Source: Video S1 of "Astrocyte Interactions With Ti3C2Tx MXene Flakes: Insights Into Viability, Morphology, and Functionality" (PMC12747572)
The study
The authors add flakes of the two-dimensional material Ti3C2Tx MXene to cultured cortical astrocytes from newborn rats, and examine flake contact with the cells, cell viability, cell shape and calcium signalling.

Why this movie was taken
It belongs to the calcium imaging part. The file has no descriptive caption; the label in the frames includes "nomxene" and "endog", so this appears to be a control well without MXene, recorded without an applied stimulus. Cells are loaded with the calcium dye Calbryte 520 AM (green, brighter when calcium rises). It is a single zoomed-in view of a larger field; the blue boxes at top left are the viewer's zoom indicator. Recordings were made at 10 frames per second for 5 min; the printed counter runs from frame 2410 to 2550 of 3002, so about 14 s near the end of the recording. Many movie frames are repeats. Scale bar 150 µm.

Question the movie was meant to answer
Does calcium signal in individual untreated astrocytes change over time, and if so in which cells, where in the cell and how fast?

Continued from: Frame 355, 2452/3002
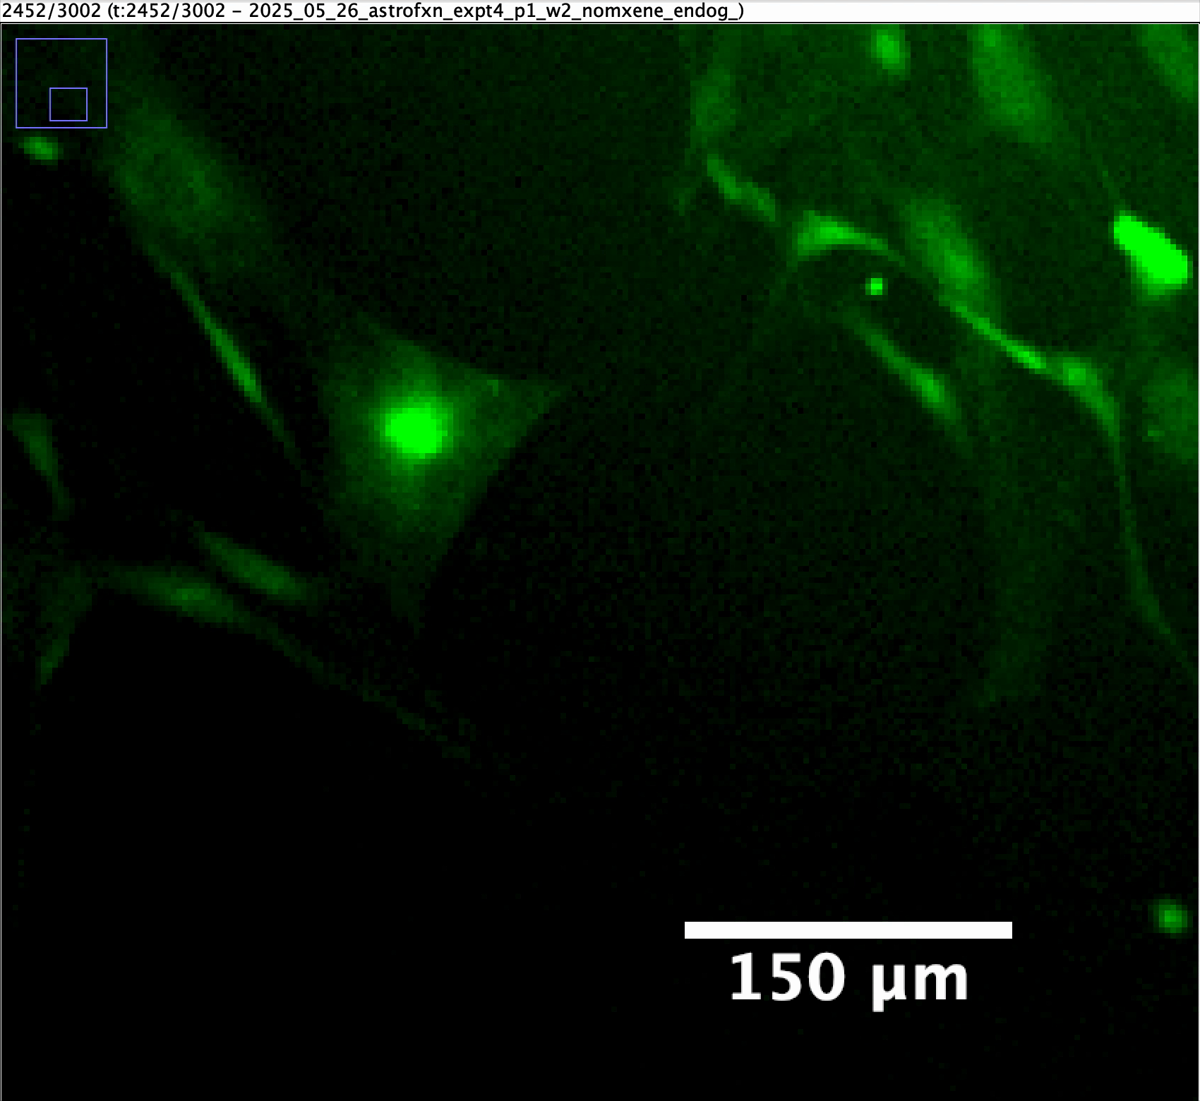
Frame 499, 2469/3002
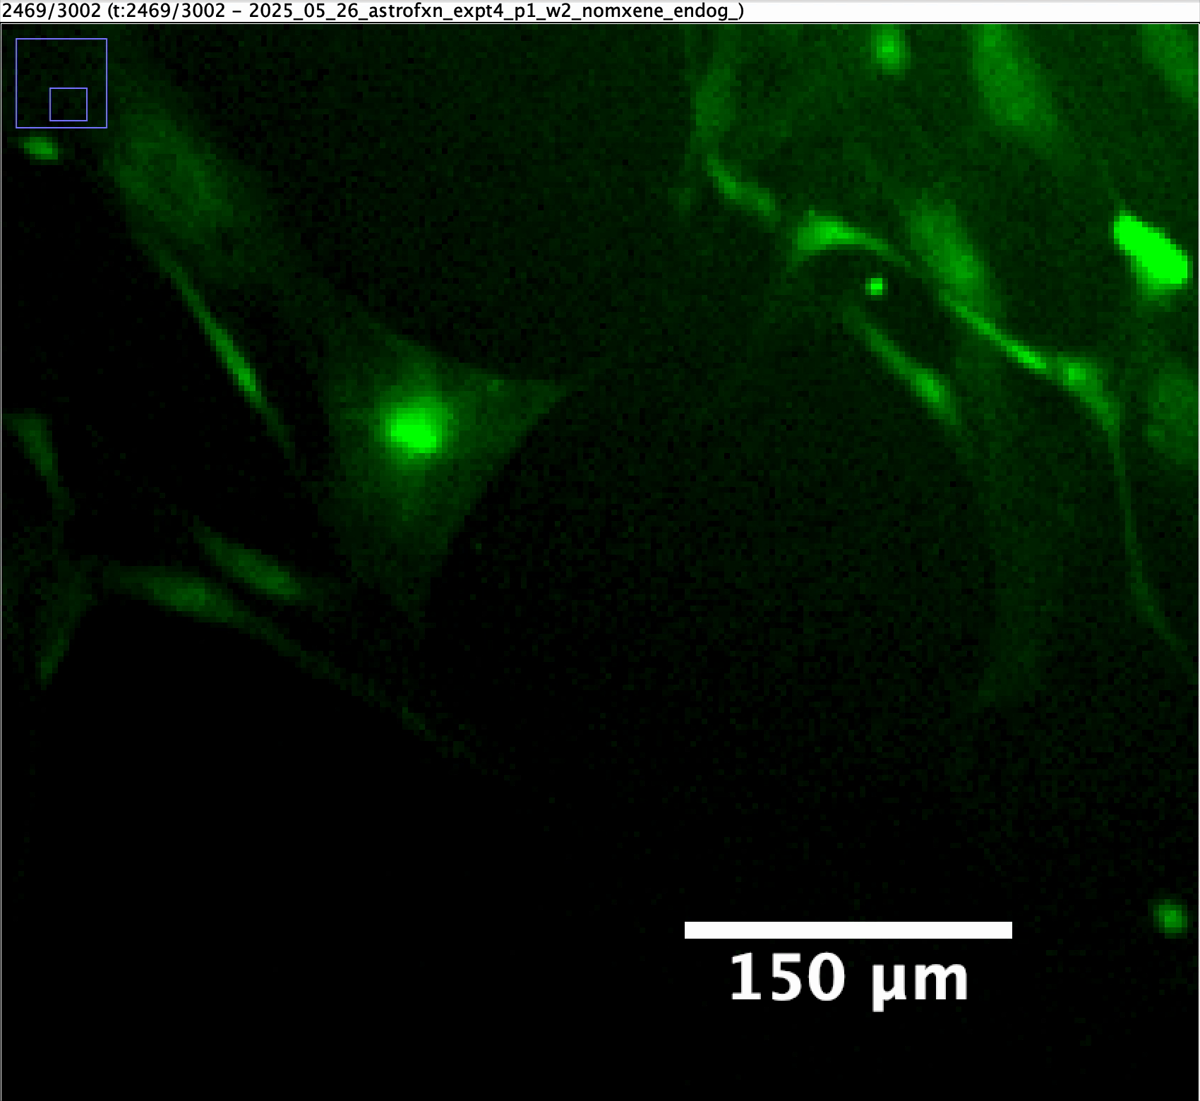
The astrocyte is now clearing calcium from its cell body and from the inner part of its spread cytoplasm, while only the tips stay elevated. Over 1.7 s the display-limited core shrinks steadily to roughly half its earlier area, and the surrounding cell body is still far brighter than at rest. Recovery is therefore slower than the steep rise. SERCA and plasma-membrane pumps are probably working against continuing release or entry, and calcium unbinding from buffers, including the dye, may prolong the tail.

The decline follows the same outward order as the rise. Signal above rest falls by about a quarter just outside the core, about a fifth at 35–45 µm and a tenth at 45–55 µm. Beyond 55 µm it edges up to its maximum and holds, so the taper pointing toward the denser group stays easy to follow. The cell body leads and the periphery lags, so the signal becomes more even across the cell. The core dims unevenly; its persistent part might be the nucleus, where calcium often clears more slowly, but thickness could explain it equally well. Neighbouring astrocytes still show no matching transient.

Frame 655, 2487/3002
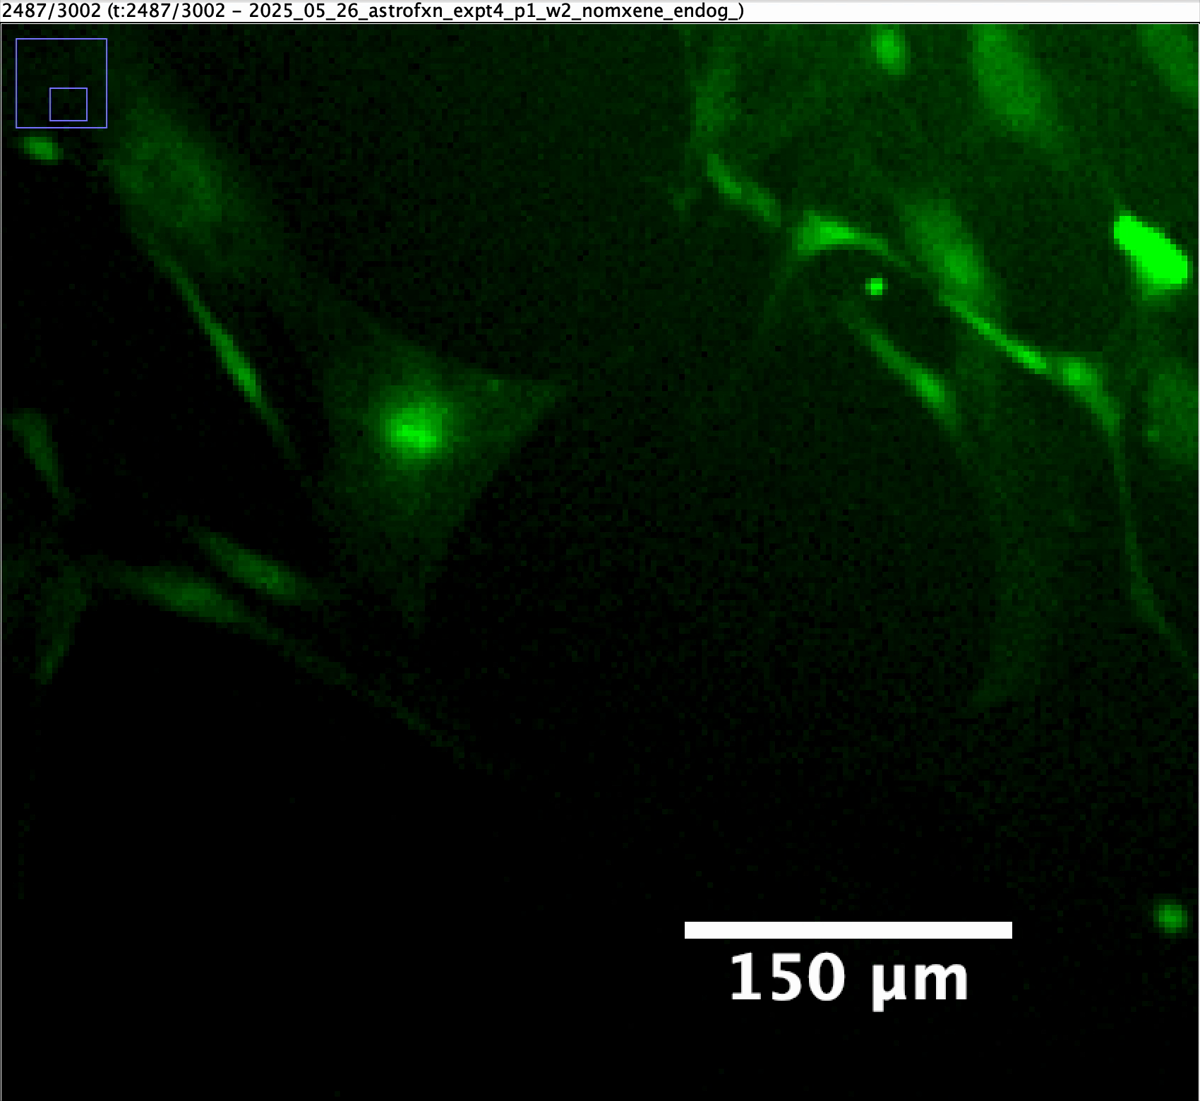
The astrocyte continues to clear calcium, and recovery now involves the whole cell. Over 1.8 s the core shrinks and, near 7.2 s, drops below the display limit, and the cell body dims fairly steadily with no second rise. Pumping therefore still exceeds release and entry, and any renewed release is too small to show. Because nothing in this cell is now hidden above the display limit, the decline can be followed directly. It is far slower than the steep upstroke.

The spread cytoplasm fades too: signal above rest falls by about a third just outside the core, about a quarter at 35–55 µm and somewhat less at the tips, which have now turned over as well. Its concave outline remains traceable because much of its calcium still sits above rest. The brightest remnant is irregular rather than a smooth oval, which weakens the nuclear reading; a thick or dye-rich perinuclear region fits at least as well.

One thin margin seems to reach the broad flat cell in the nearer group. That cell shows no matching transient, but it has begun to brighten very slightly, by about 2–3%. The responding cell is dimming meanwhile, so its stray light cannot explain this. The change may be a weak signal passed on through gap junctions or ATP, or a coincidental drift in that cell.

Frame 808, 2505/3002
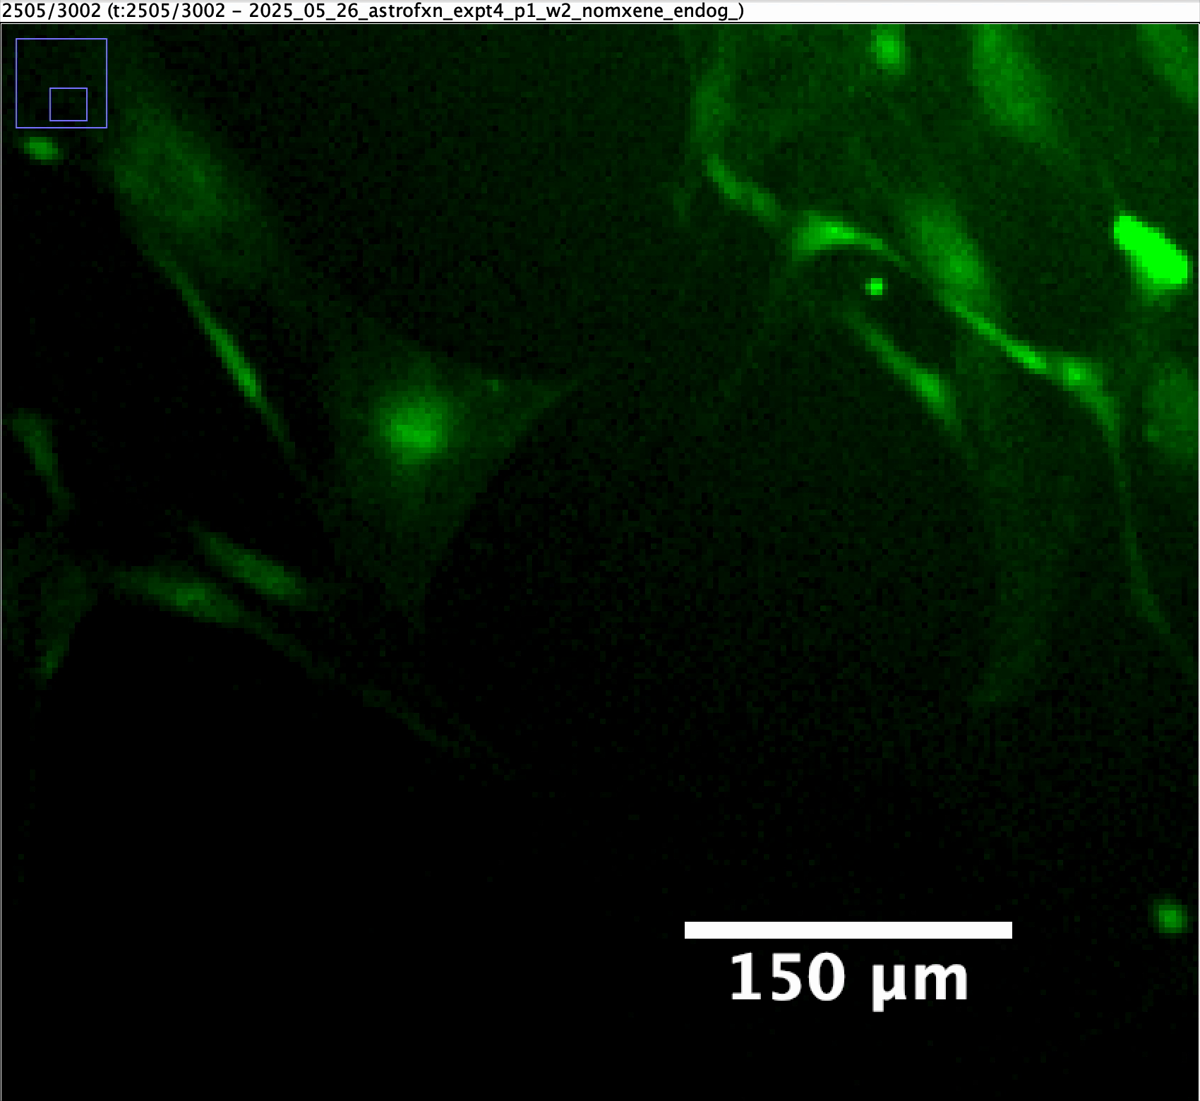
The astrocyte keeps pumping calcium out of its cytosol, and all of the cell is now readable below the display limit. Over 1.8 s the cell body loses a bit over a third of its remaining signal above rest, without a plateau or second rise. Photobleaching or a focus shift is unlikely, because most neighbouring cells keep their brightness over the same interval. Net removal by SERCA and plasma-membrane pumps explains the decline better.

The last bright patch fades in place, keeping much of its irregular shape. That favours a thick or dye-rich perinuclear region over a persistent release site, though it doesn't exclude one.

The spread margins lose nearly the same fraction, about 30% at 25–55 µm and a little over 20% at the tips. They look steadier mainly because there was less signal to lose, but the tips do clear somewhat more slowly, and the taper toward the denser group can still be traced. The cell body is also still brighter than before the event, so about 8 s after the steep rise recovery is incomplete. The broad flat neighbour continues its very slight brightening, spread over its body; no cell shows a matching transient.

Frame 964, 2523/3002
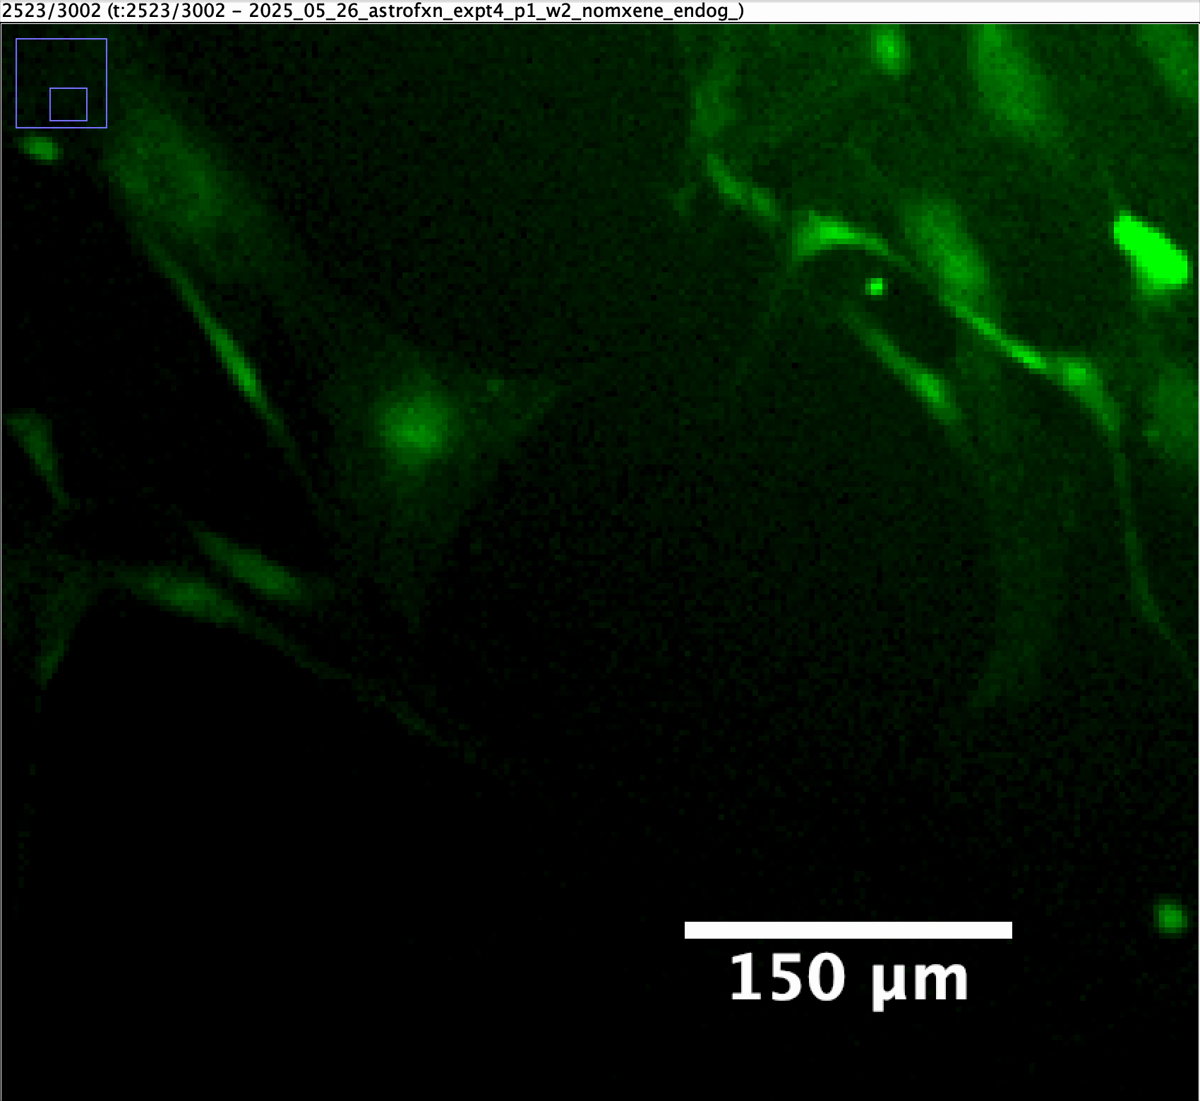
The astrocyte is still removing calcium at much the same proportional pace. Over 1.8 s the cell body's raw brightness dims by about a fifth, a smaller step than in the previous interval of equal length, with no second rise. Measured above the resting glow, however, it loses about two fifths of what remained, as much as before. The smaller step therefore reflects less calcium left to remove, as expected when SERCA and plasma-membrane pumps work in proportion to it, and no extra late source is needed. Calcium return from buffers or mitochondria, or a small residual leak from the reticulum, could still be present, and dye brightness alone can't separate these.

The thin margins are clearing too: signal above rest falls by a quarter to a third, and the taper toward the denser group is fainter and harder to follow at its tip. The bright perinuclear patch blends further into the cell body, as expected if it mainly reflected thickness or dye content. About 10 s after the steep rise, the cell body remains above its resting glow.

No neighbour shows a matching transient. The broad flat cell is still creeping up, and one process in the denser group fades slightly, too little and too slowly to resemble the transient.

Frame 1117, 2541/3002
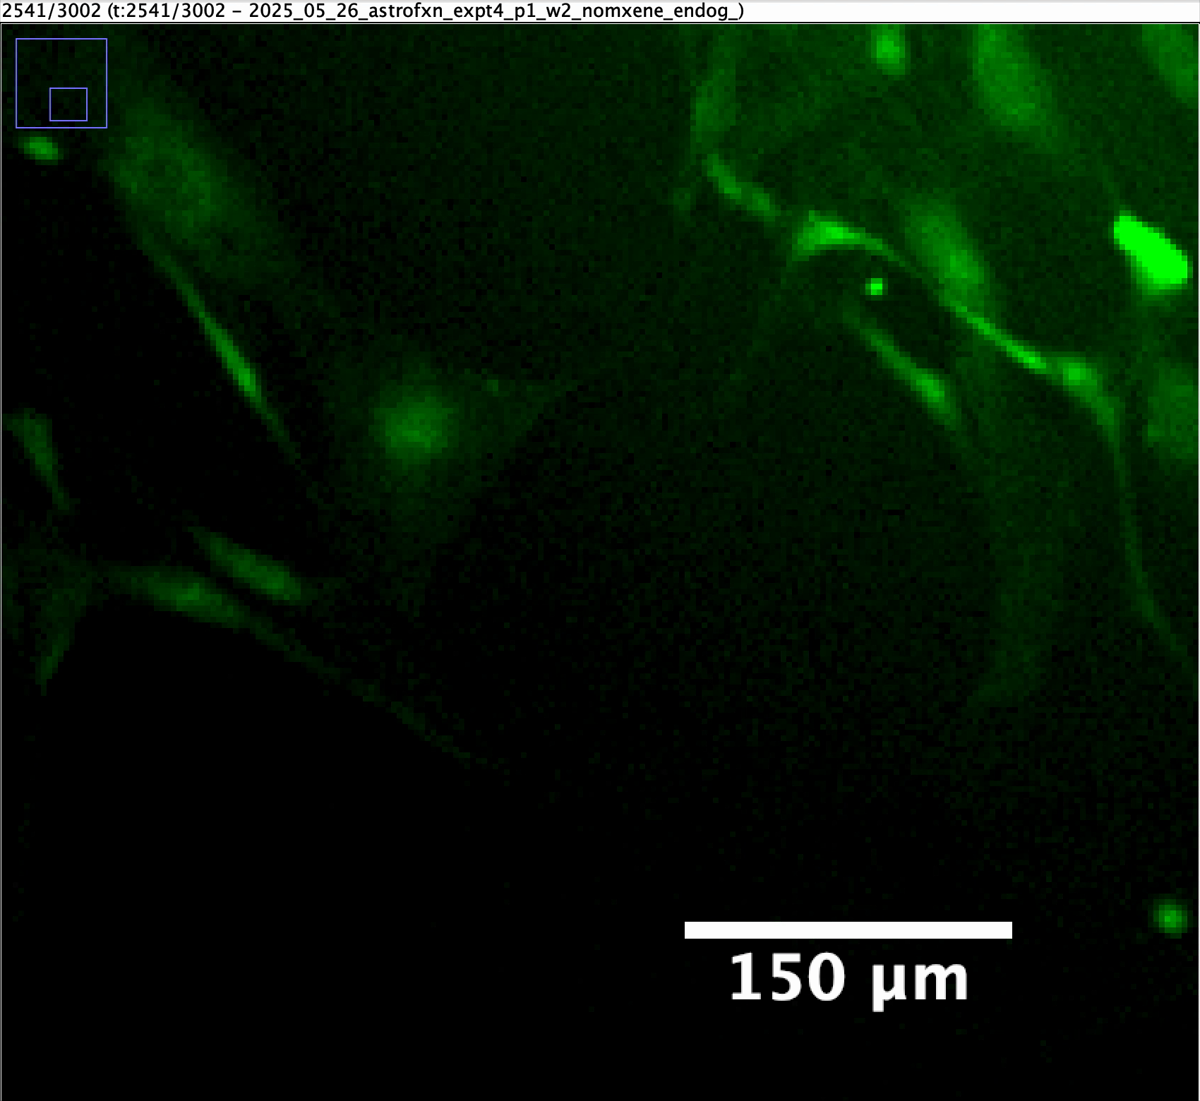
The astrocyte is returning toward resting calcium, with removal still ahead of any remaining release or entry. Over 1.8 s the cell body dims by roughly another fifth, with no second rise. That is about half of what remained above its resting glow, a similar or slightly larger fraction than before, so the tail looks close to exponential, as expected when pumps clear calcium roughly in proportion to what remains. The time constant is about 3–4 s over the cell body, although noise and the short resting baseline limit its precision.

The thin margins keep clearing as well, losing about a third of their remaining signal. Their time constant is nearer 5 s toward the tips, so the taper toward the denser group stays faintly traceable while the cell body catches up with rest. Thin cytoplasm has much membrane for its volume, so slower clearance there probably means fewer active pumps or some continuing entry rather than geometry. The small marginal spot also persists in place and dims with its surroundings, which favours a thicker or dye-rich structure over an active release site.

Nearly 12 s after the steep rise, no neighbour shows a matching transient. The broad flat cell's slight rise, about 5–6% in all, is levelling off.

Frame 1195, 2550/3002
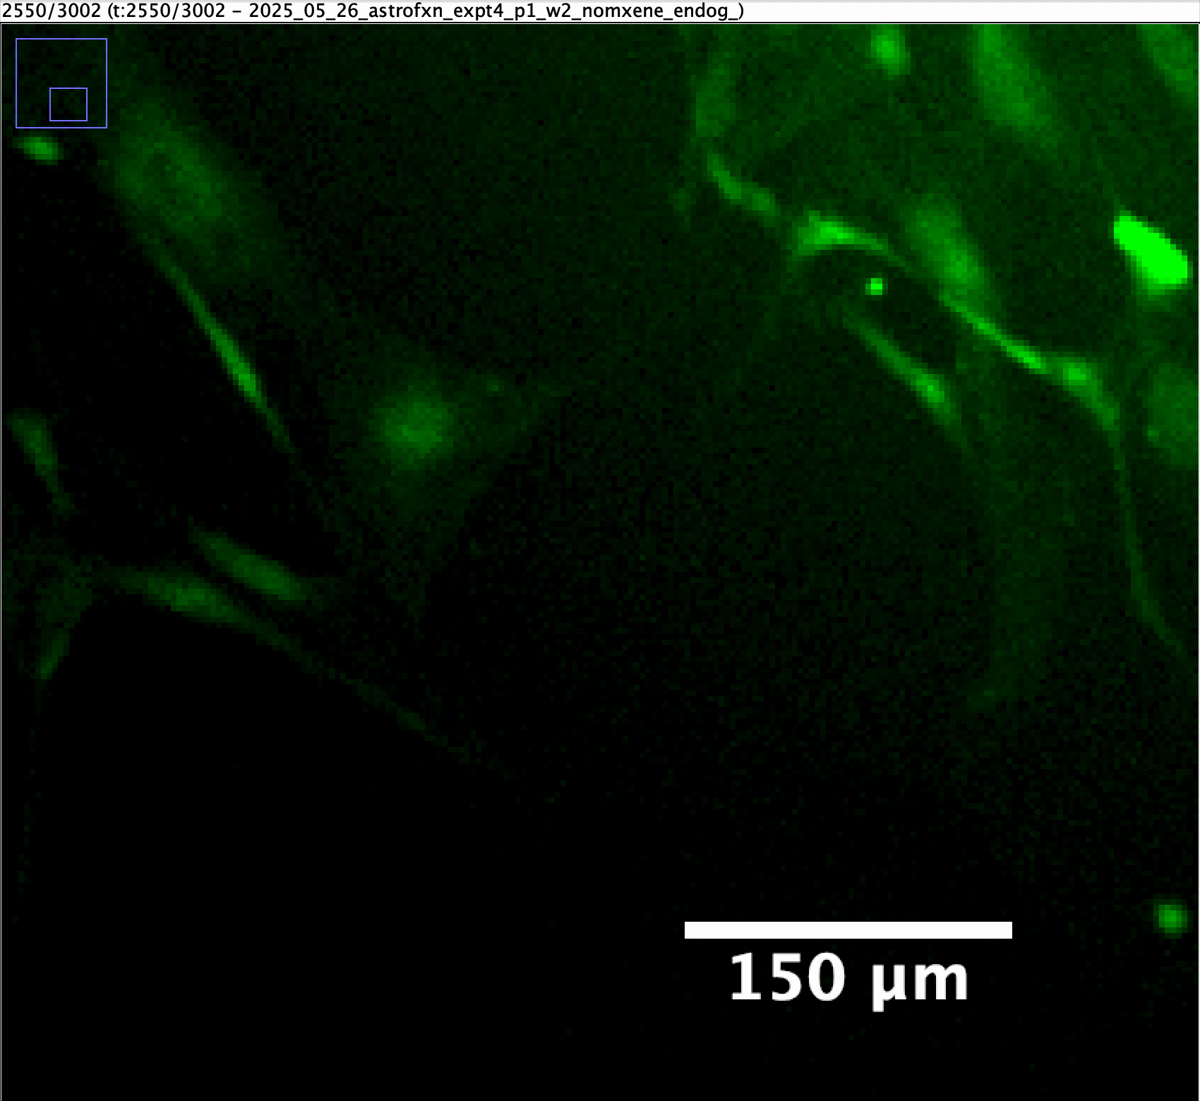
The astrocyte is close to the end of its recovery, with removal of calcium now only slightly ahead of whatever release or entry remains. Over 0.9 s the cell body dims by perhaps a tenth or less, with no second rise. It has not quite reached rest: around the centre it remains less than a tenth of its peak rise above the starting glow. The taper and concave margin remain faintly traceable, and the outermost cytoplasm still holds about a quarter of its smaller rise, so the tips finish last.

Most cells in the denser group are steady; one process there has faded slightly over the movie, and none has fired. The broad flat cell that the margin seems to touch ends about 6% brighter than it began, a small, slow change beginning after the transient's peak. In these 14 s, one untreated astrocyte produced a spontaneous transient that climbed within about 1–2 s, led in the cell body, reached the margins in order of distance and took more than 10 s to clear. That asymmetry fits regenerative store release followed by slower pumping, but the movie doesn't identify the calcium source, and a single event says nothing about how often such cells fire.

